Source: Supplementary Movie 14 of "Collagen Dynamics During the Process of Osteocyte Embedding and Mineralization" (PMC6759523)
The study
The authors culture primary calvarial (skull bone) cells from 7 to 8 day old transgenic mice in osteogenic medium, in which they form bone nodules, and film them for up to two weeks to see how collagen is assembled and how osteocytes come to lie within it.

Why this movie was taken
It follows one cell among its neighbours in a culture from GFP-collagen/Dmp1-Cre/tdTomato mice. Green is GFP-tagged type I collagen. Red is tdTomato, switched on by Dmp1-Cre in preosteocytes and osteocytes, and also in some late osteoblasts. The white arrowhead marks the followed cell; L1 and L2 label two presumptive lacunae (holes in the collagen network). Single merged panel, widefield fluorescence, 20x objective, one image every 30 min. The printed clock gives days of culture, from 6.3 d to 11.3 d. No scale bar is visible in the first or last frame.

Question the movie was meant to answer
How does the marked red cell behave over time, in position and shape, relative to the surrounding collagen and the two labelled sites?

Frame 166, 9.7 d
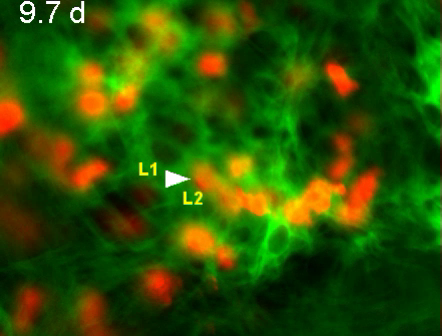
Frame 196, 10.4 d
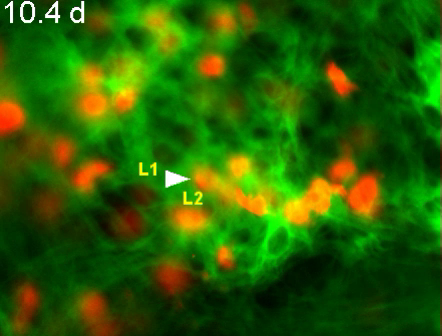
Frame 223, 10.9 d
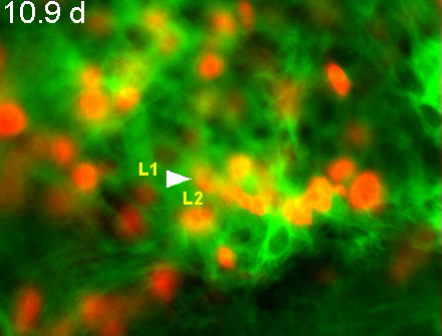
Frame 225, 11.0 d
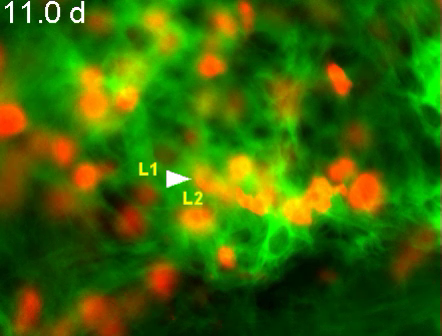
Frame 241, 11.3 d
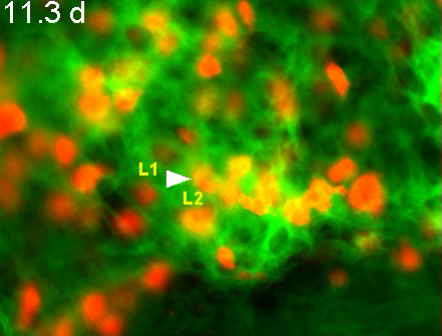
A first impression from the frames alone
A compact GFP-rich, tdTomato-poor focus emerges inside a ring of tdTomato cells. Seen: from about 10.3-10.4 d a smooth, bright GFP patch about half a cell wide stands out just below the GFP- and tdTomato-positive cell. It keeps its place to 11.3 d while tdTomato bodies close around it (marked cell, its band, the pair, and a late body on the far side). It looks solid rather than fibrillar and is not in the notes. Inference: it may be shared matrix deposited by the surrounding cells, or a Dmp1-negative osteoblast full of procollagen enclosed by them. It could also be ordinary collagen that looks patch-like because it is framed by tdTomato.

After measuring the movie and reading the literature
Old collagen node newly framed by red cells
A bright green spot that seems to appear among red bone cells at day 10.3 is a collagen-rich spot already visible days earlier, and what changes late is mainly that red cells close around it.

What cannot be settled comes first: the movie has no nuclear, procollagen or mineral stain and no DIC panel, and green is near full scale at the spot from about frame 180. So cell versus matrix, and any brightening after day 10.3, are untested.

In these cultures osteoblasts weave a honeycomb of collagen, and cells later switch on Dmp1-Cre/tdTomato and settle in its holes. The reader noticed a smooth green spot inside a ring of red cells from day 10.3 and suggested shared new matrix, a hidden collagen-filled cell, or ordinary collagen framed by red.

The spot is real but does not emerge then. In green alone it is a local peak by day 7.3-7.5 and keeps its place. I tracked 40 green peaks. From frame 60 to 193 this one changed by a factor of 0.96 relative to the median peak, the 45th percentile. Its prominence is 39 grey levels at frame 60, 38 at 193 and 18 at 241. Some measurements go the other way: against two single collagen references it rose, from 0.66 to 1.16 and from 0.81 to 1.05 between frames 1 and 193, with a bump to 1.25 on one at frame 180. Its neighbours brightened too over frames 151-191, so condensation, secretion or a focus change remain open.

What changes late is red. The share of directions with strong tdTomato goes from 0.47 at frame 193 to about 0.9 from frame 223, mostly as a far-side body brightens. Whether that is movement or reporter switch-on I did not separate. This is local: of 29 low-red green peaks, 5, 3 and 4 are largely ringed at frames 60, 193 and 241. A second ringed focus I first counted as a repeat had red on all sides at frame 60, so it is not one. No focus in Movies 11-13 becomes fully ringed (0 of 3); Movies 12 and 13 have partly ringed gaps.

Before saturation the spot's green falls steadily from its centre, with no nuclear dip, whereas the same profile shows a clear dip in a known hole. That disfavours, without excluding, a procollagen-filled cell; tagged procollagen does collect near the nucleus in fibroblasts (PMC8860094).

I read it as an ordinary dense collagen node that becomes framed, about 80%. The source paper gives the general rule: tdTomato turns on in foci of concentrated collagen, and collagen area plateaus near day 7 while red keeps rising. Fig. S2 shows this movie only to day 8.5 and not this spot. Low interest.

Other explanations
1. Dmp1-negative osteoblast full of procollagen (about 13%). For: compact and smooth; GFP-tagged collagen is seen inside cells around the nucleus (PMC8860094); the source paper mentions intracellular accumulation after media change. Against: no nuclear dip, about 6 um peak, continuous with a collagen strand, fixed for days. But widefield blur could hide a nucleus; the deciding test (nuclear and ER/procollagen stain) cannot be run.

2. New matrix laid down jointly by the ring after 10.3 d (about 4%). Against: it precedes the ring and gains no more than its peers up to f193. After f193 the test is lost to clipping, so late deposition is not measured.

3. Display or compression artefact with no GFP maximum (about 1%). Against: a maximum is present before saturation and before full enclosure.

4. Focus change (about 2% as the main cause). Frames are best-focus picks from 5 planes; f131-137 are blurred and f223-224 jump. It may contribute to the smooth look and the f151-191 rise.

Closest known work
PMC6759523 (opened): nearest. Same: dense GFP-collagen foci laid down first, tdTomato cells accumulating in them afterwards. Differs: nodule scale, not one cell-sized node. Left as new: only the description of one such node in one movie.
PMC8860094 (opened): tagged type I procollagen seen around the nucleus in live fibroblasts; relevant only to the procollagen-filled-cell rival, no bone nodule or red ring.
PMC8315029 (not opened, search abstract only): osteocytes directly build mineralized bone; not this observation.

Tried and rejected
Withdrawn: my first reading that a second focus (x 114, y 84) has the same history. Tracked, its red-direction share is 1.00 (f60), 0.62 (f107), 0.69 (f193), 0.94 (f241) and its core was red (167) at f60; its GFP gain is 0.69. Withdrawn: any suggestion that GFP peaks in general become enclosed (5, 3, 4 of 29 at f60, f193, f241). Not informative: 40 of 40 frame-193 peaks already prominent at f60, since the search window picks a maximum. Rejected as measures: half-max area (leaks once neighbours saturate), colour-threshold area (merges with open collagen), fixed-position core/ring ratio (1.41 f1, 1.31 f193, 1.18 f241; affected by up to 6 px drift), GFP/local median (4.4 f60, 3.1 f193, 2.4 f241; background brightens and saturation compresses it). One red control coordinate missed its cell. No duplicate frames; jumps at 27 and 223-224.

